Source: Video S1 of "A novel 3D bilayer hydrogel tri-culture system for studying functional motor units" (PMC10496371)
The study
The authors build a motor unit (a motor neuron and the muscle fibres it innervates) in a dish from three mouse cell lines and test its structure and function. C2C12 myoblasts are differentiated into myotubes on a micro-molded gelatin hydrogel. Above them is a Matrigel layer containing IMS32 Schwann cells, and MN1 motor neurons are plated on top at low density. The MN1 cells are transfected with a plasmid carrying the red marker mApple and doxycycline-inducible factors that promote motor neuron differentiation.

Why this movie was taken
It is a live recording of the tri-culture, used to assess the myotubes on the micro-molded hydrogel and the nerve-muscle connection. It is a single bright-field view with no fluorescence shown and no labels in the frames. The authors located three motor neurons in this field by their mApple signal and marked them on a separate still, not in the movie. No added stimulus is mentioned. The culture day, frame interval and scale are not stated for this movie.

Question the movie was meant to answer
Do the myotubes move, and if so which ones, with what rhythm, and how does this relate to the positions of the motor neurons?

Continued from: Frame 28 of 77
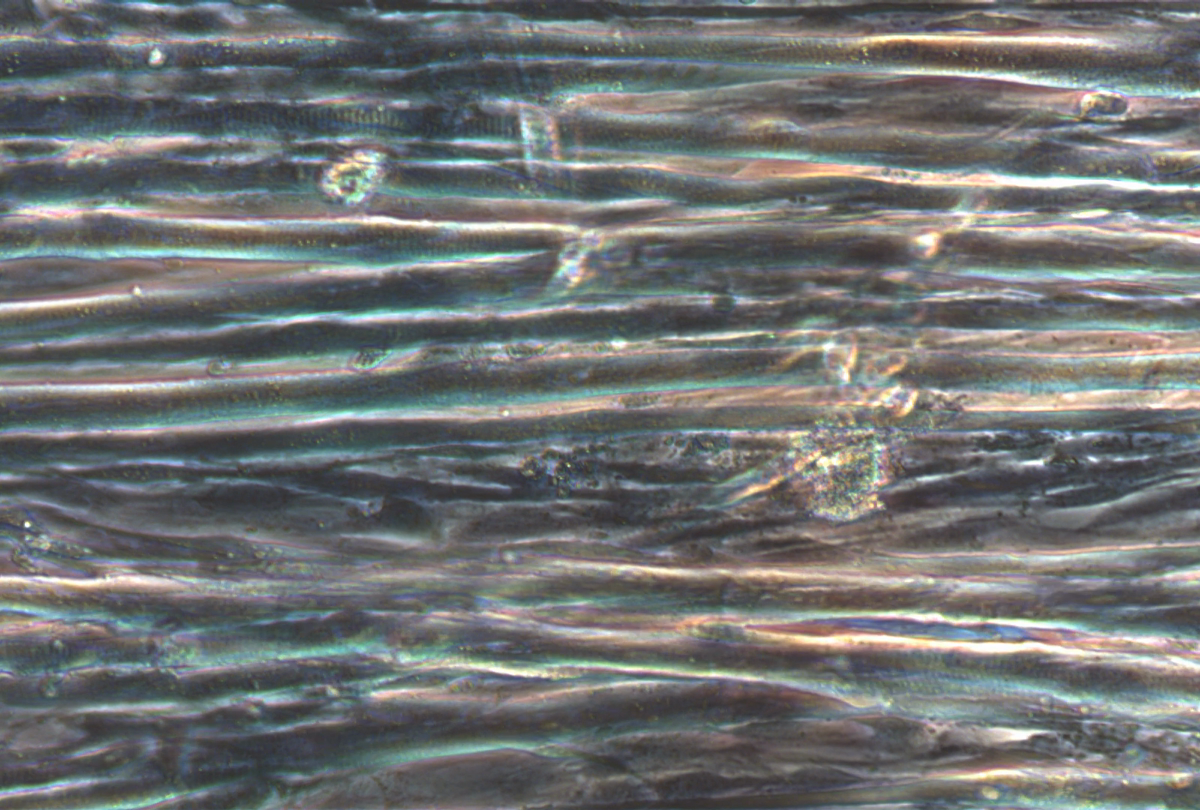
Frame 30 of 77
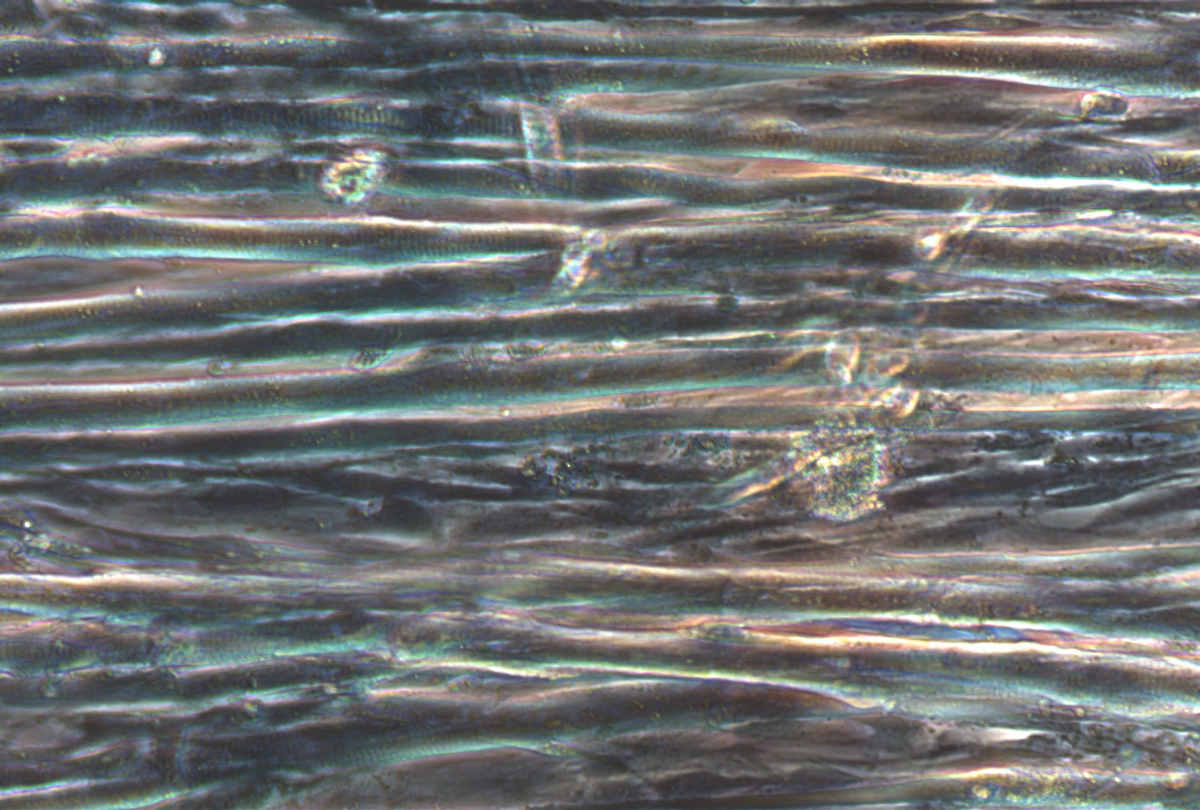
The double twitch ends, but the myotubes do not all relax together. By frame 29 the small bright cell has slid most of the way back, and by frame 30 the upper group is at rest. In the lower half, the bright-edged myotube with the tapering border and the cross-banded fibre beside it are still clearly displaced at frame 29 and return only by frame 30. Two contractions in quick succession probably left more calcium to clear in these fibres, or a further activation reached them alone.

The fibre just below the thin, irregular ones keeps its beat. Its rounded body is sharp and in place at frame 29, then slides and almost vanishes as the streak smooths at frame 30, three frames after frame 27. A regular rhythm in this fibre is now well supported, and the shared contractions on either side have not obviously shifted it. Whether its pacemaker is muscular or neuronal is not shown.

The clump and thin fibres stay fixed.

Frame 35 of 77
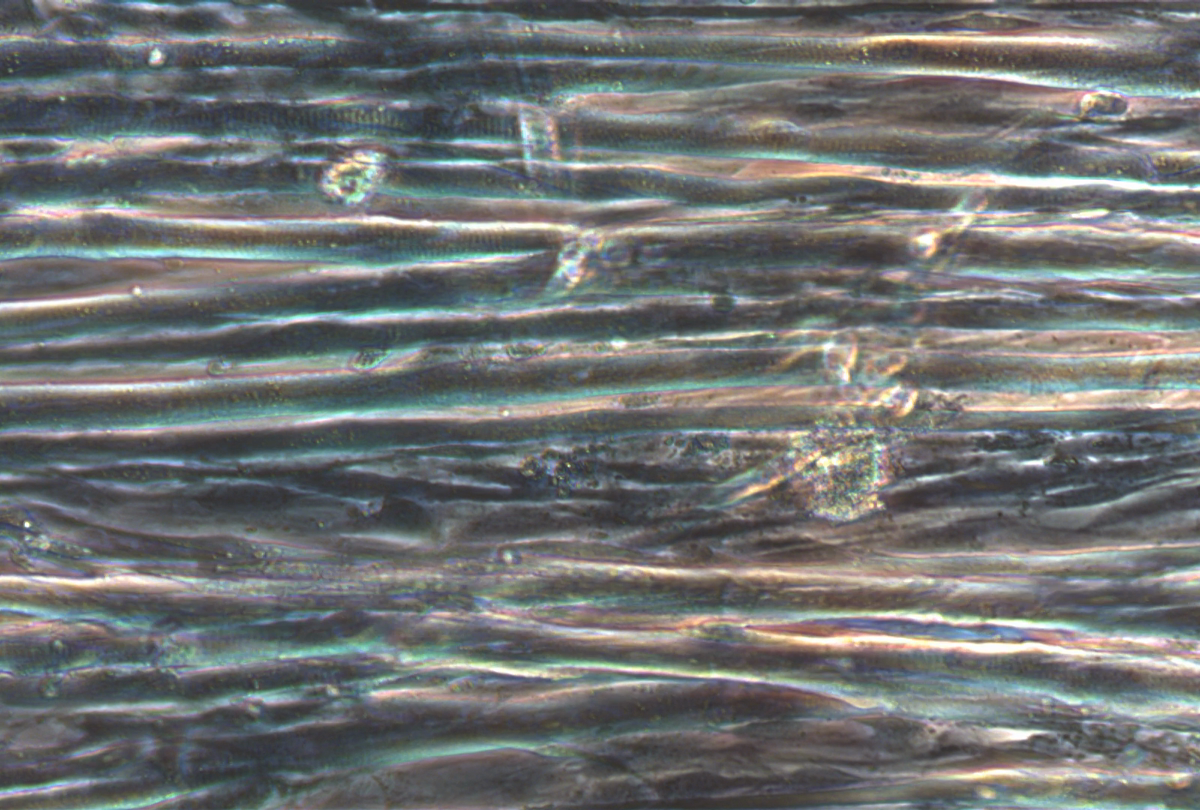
Both larger groups contract twice, and the single fibre beats between them. At frame 31 the lower cross-banded myotubes are already moving while the small bright cell has hardly shifted; at frame 32 the upper group reaches its full displacement. By frame 33 both are almost at rest. At frame 35 they contract again, this time together within one step, and the bright cell is dragged as far as in any earlier twitch.

The lower group's slight lead, also seen at frames 4 and 19, suggests that activation reaches it first or that its fibres shorten faster.

The fibre just below the thin, irregular ones finishes its previous beat at frame 31, then beats again at frame 34, its rounded body sliding and recovering. At frame 35, with strong movement on both sides, the body is back in its resting place. It continues to follow its own timetable of just over three frames.

The clump and thin fibres stay fixed. The larger groups keep no such regular spacing.

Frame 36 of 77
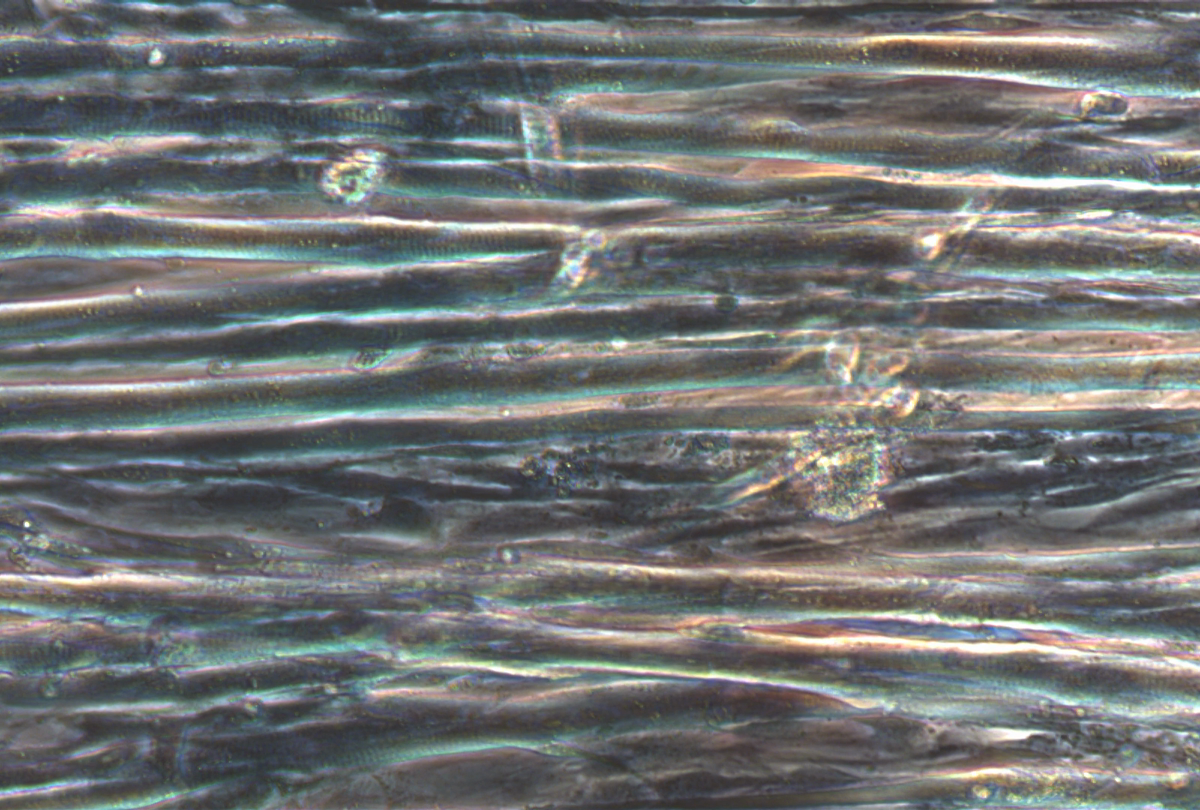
Both larger groups relax in this step, ending the twitch at frame 35. The small bright cell slides back about nine-tenths of the way, the angular cell and the cells above the clump return with it, and the lower myotubes move back the other way as their bands and granules sharpen. The rounded cell near the upper edge and the clump hold still. The same one-step return followed the twitch at frame 14, so rapid calcium re-uptake and elastic recoil of the gel probably act in the same way each time.

The graded displacement, greatest at the bright cell and least just above the clump, suggests that one set of upper fibres does the pulling and its force fades into neighbouring tissue.

The fibre just below the thin, irregular ones is at rest, with its rounded body sharp and in place, two frames after its own beat. What starts each shared twitch remains unseen.

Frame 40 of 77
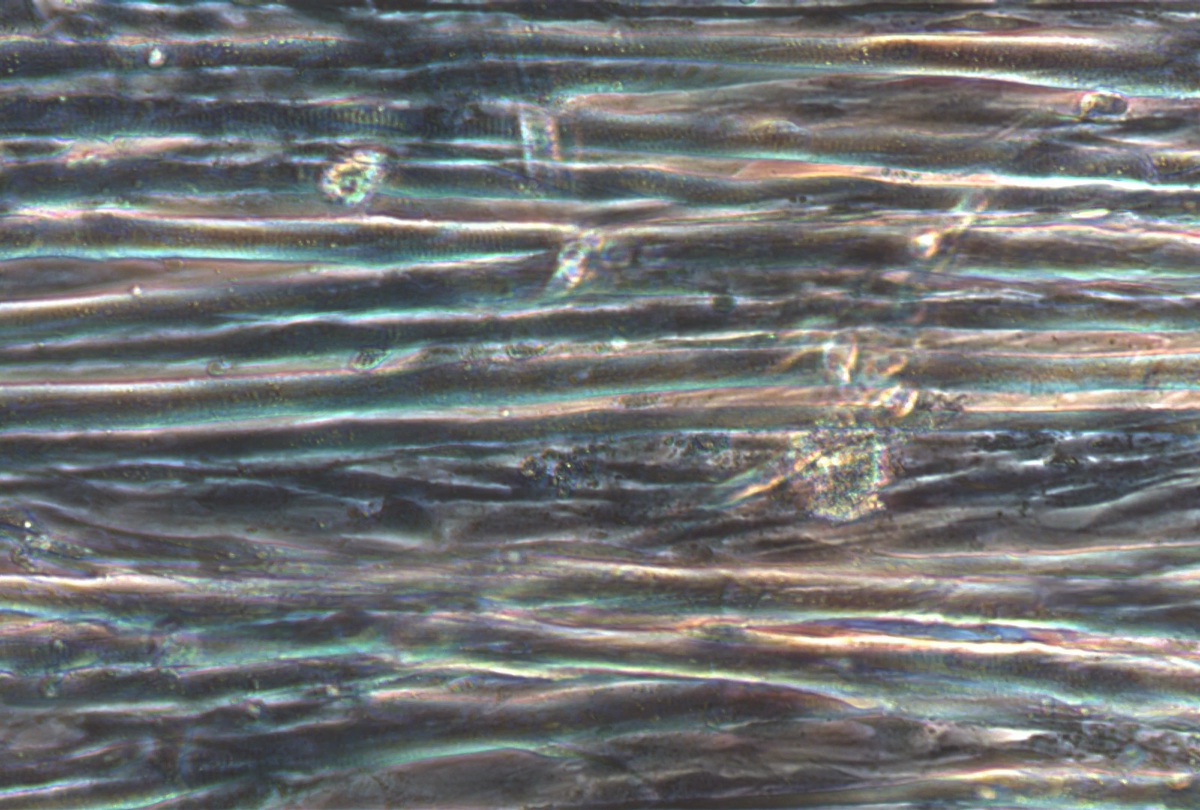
The single lower fibre beats alone at frame 37, and then, after two quiet frames, all the active myotubes contract together at frame 40. At frame 37 the rounded body in the fibre just below the thin, irregular ones slides and its granular streak smooths, three frames after its last beat, while the upper group stays still. Frames 38 and 39 are close to rest everywhere.

At frame 40 the small bright cell is dragged strongly along the upper fibres, the angular cell and the cells above the clump follow, and the lower cross-banded myotubes shift the other way and blur. The single fibre's beat falls in the same step, its body displaced and faded.

That coincidence does not require a common trigger, because a fibre beating about every three frames was due then, and it has stayed at rest through other shared twitches, such as frame 35. The shared contractions remain unevenly spaced, from two to about six frames apart so far. This suggests irregular activation beside a regular one.

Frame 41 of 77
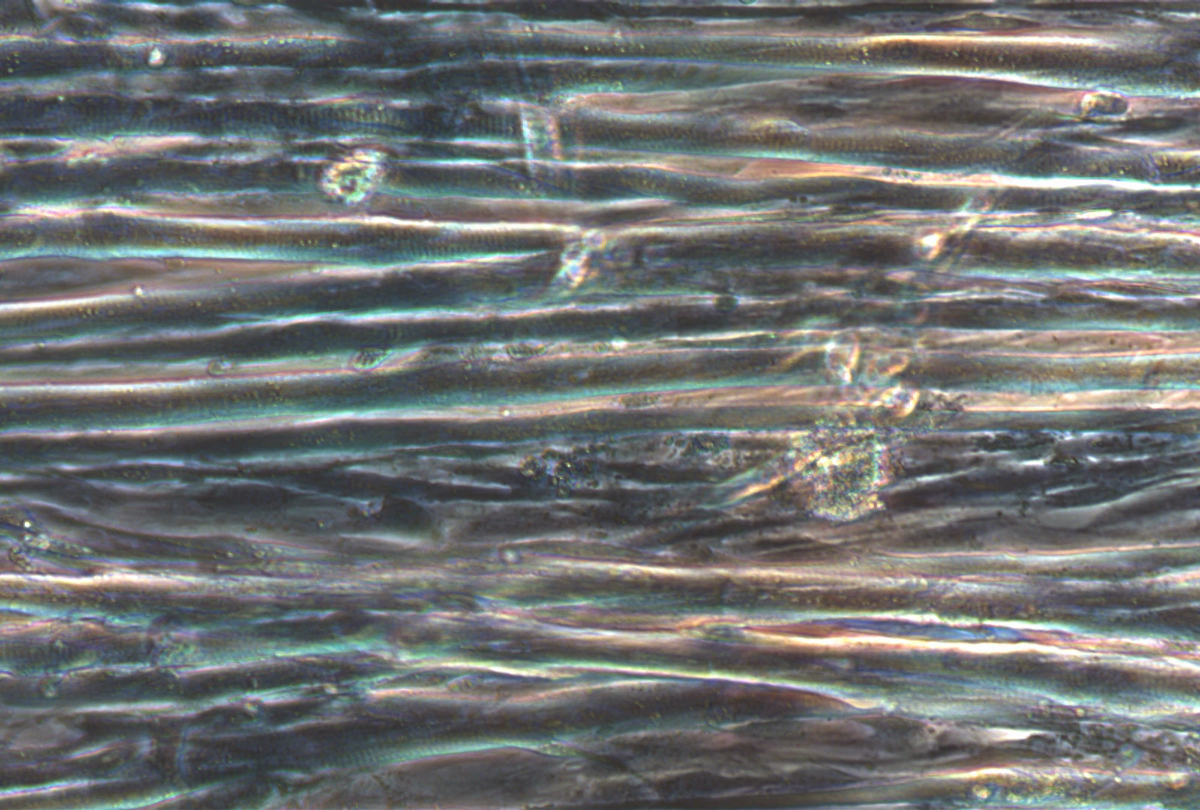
All the active myotubes relax together, completing a brief twitch. The small bright cell slides back nearly to its resting place, the angular cell and the cells above the clump follow, and the lower cross-banded myotube regains distinct striations. The rounded body of the fibre just below the thin, irregular ones is also almost back in place, though its streak is still a little soft. The clump and thin fibres stay fixed, so refocusing of the field is unlikely.

Calcium re-uptake, cross-bridge detachment and recoil of the stretched gelatin would account for the common return. Most twitches here last only one or two frames, so the frame interval is close to the length of a twitch, and their apparent strength depends partly on when the frame falls.

The shared relaxation follows from the coincident start at frame 40 and adds no evidence of one trigger for all fibres. Neuronal drive is still not established.

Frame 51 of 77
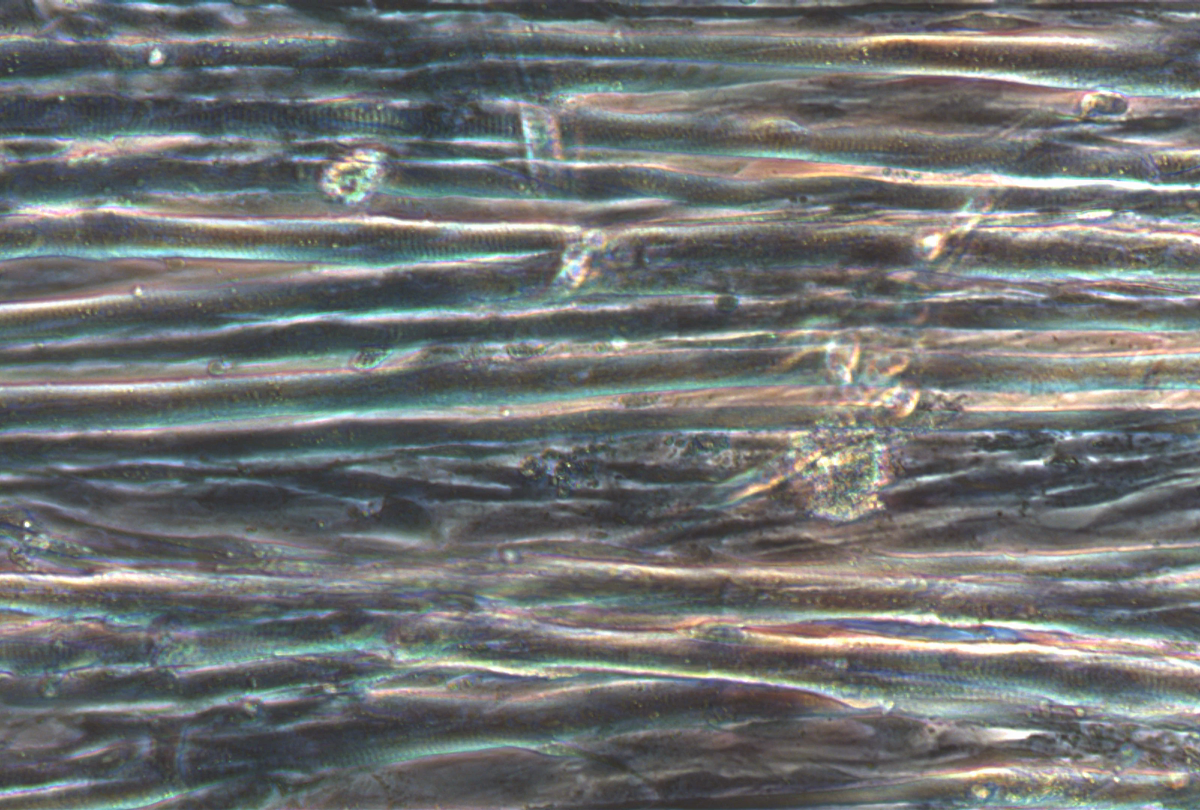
The myotubes go through the longest shared contraction so far, and it involves different fibres in sequence. At frame 46 the lower cross-banded myotubes shift and blur and the upper group starts to move. The upper group then stays displaced through frame 49, only about half as far as in its strongest twitches, and is back at rest by frame 51. The lower fibres that led have largely relaxed by frame 48, but the bright-edged myotube with the tapering border now makes its largest movement, at frames 48–49.

Two overlapping activations, the second reaching the upper group and the bright-edged fibre without all the lower ones, would explain this. The lower myotubes are thus separate units that usually, but not always, fire together.

The fibre just below the thin, irregular ones keeps beating, at frames 44, 47 and 50, before, during and after the shared event. Its rhythm again looks independent. The clump and the thin fibres beside it stay fixed, so this is not a change of focus.

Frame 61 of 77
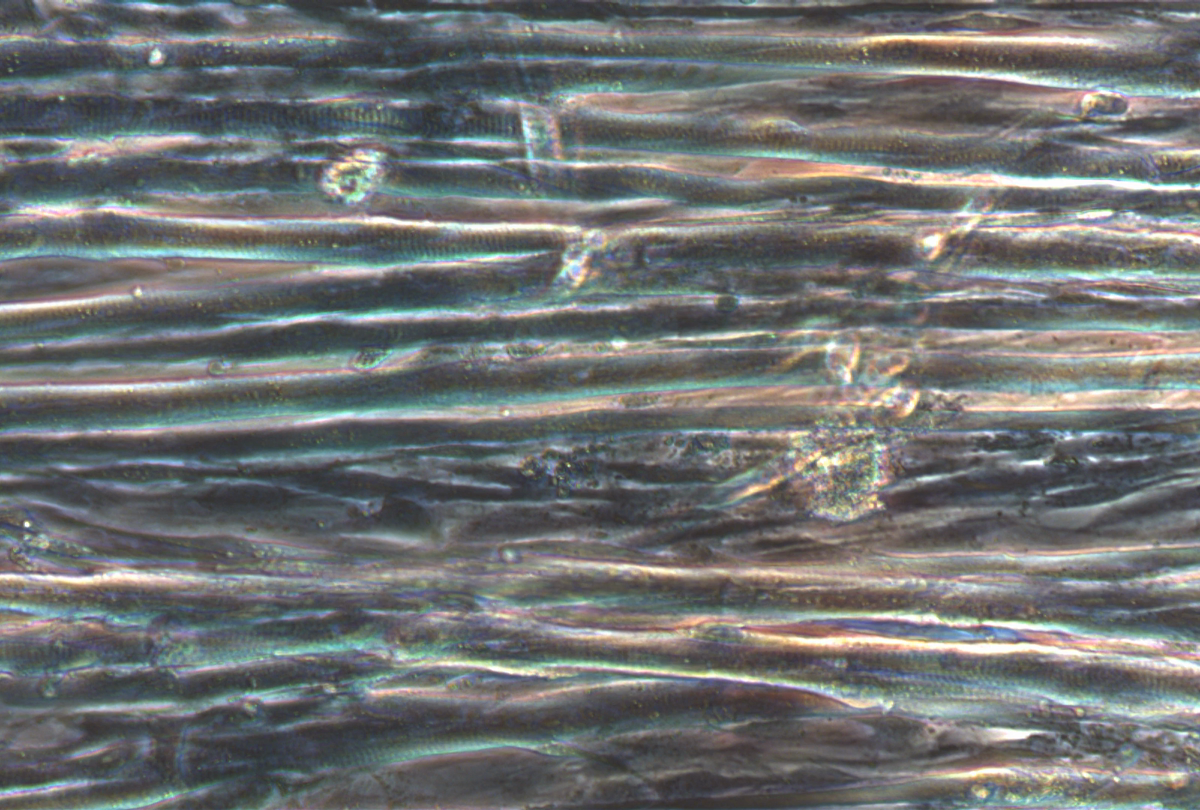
The upper and lower groups contract together once, at frames 55–56, while the single fibre carries on with its regular beat. The lower cross-banded myotubes are clearly displaced at frame 55, when the small bright cell has only begun to move; at frame 56 the upper group reaches its greatest shift as the lower one recovers, and by frame 57 both are back at rest. The lower group's lead has recurred too often to be chance sampling.

The fibre just below the thin, irregular ones beats weakly across frames 53–54 and clearly at frames 57 and 60, its rounded body sliding and returning each time. At frames 55–56 the body stays in place.

The gap since the previous shared event is longer than the gaps earlier in the movie, so the larger groups may be firing less often, while the single fibre has not slowed. Different pacemakers, muscular or neuronal, would allow this. Cross-bands remain visible at rest, so sarcomeres have not been lost.

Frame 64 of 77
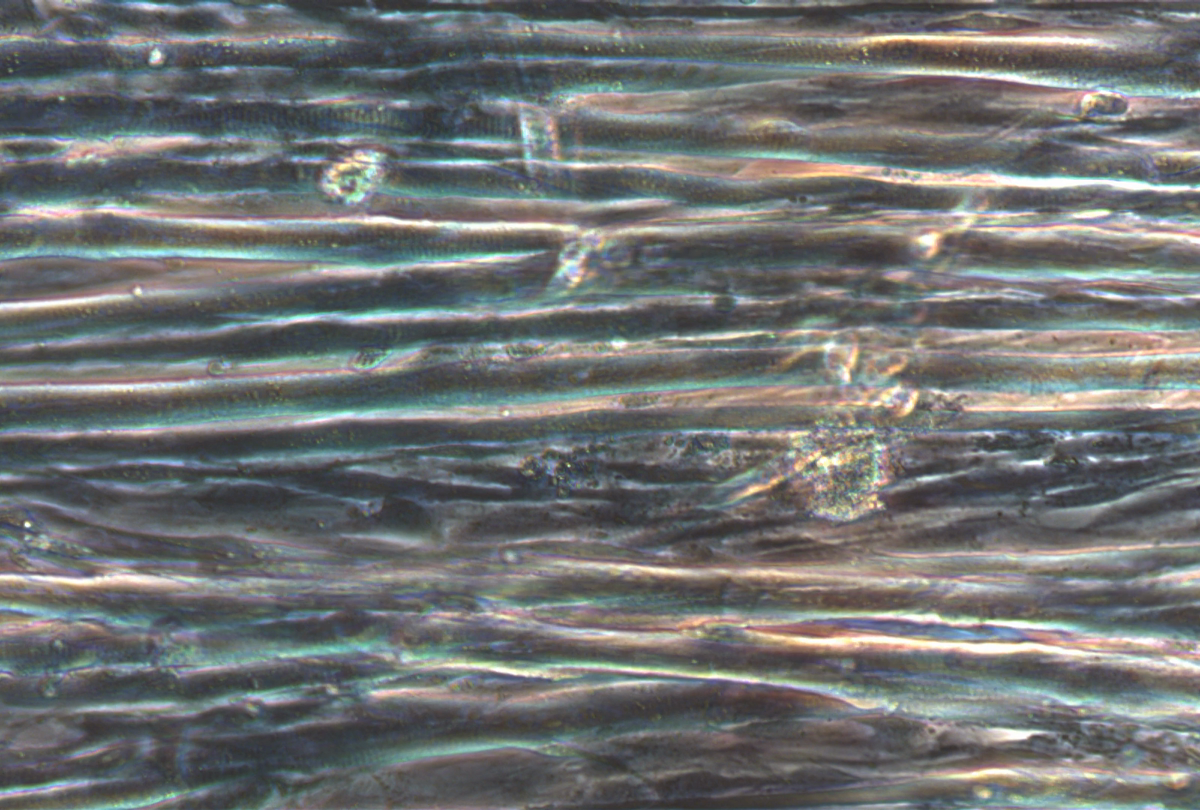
The upper and lower groups contract together again, and the lower group once more goes first. At frame 62 everything is at rest. At frame 63 the cross-banded lower myotubes have shifted and blurred while the small bright cell has barely moved. At frame 64 the bright cell and the angular cell reach their full displacement along the upper fibres, while the lower fibres are still shifted. The clump and thin fibres stay sharp, so refocusing of the field is unlikely.

This short delay could mean that excitation travels from the lower to the upper group, that a common input reaches them at slightly different times, or that the lower fibres shorten faster. Slow transmission of pull through the gel is less likely, because the fibres between do not move.

The fibre just below the thin, irregular ones also changes across frames 63–64, its streak smoothing and its body softening. That is when its next beat was due after frame 60, so the coincidence need not mean a shared trigger.

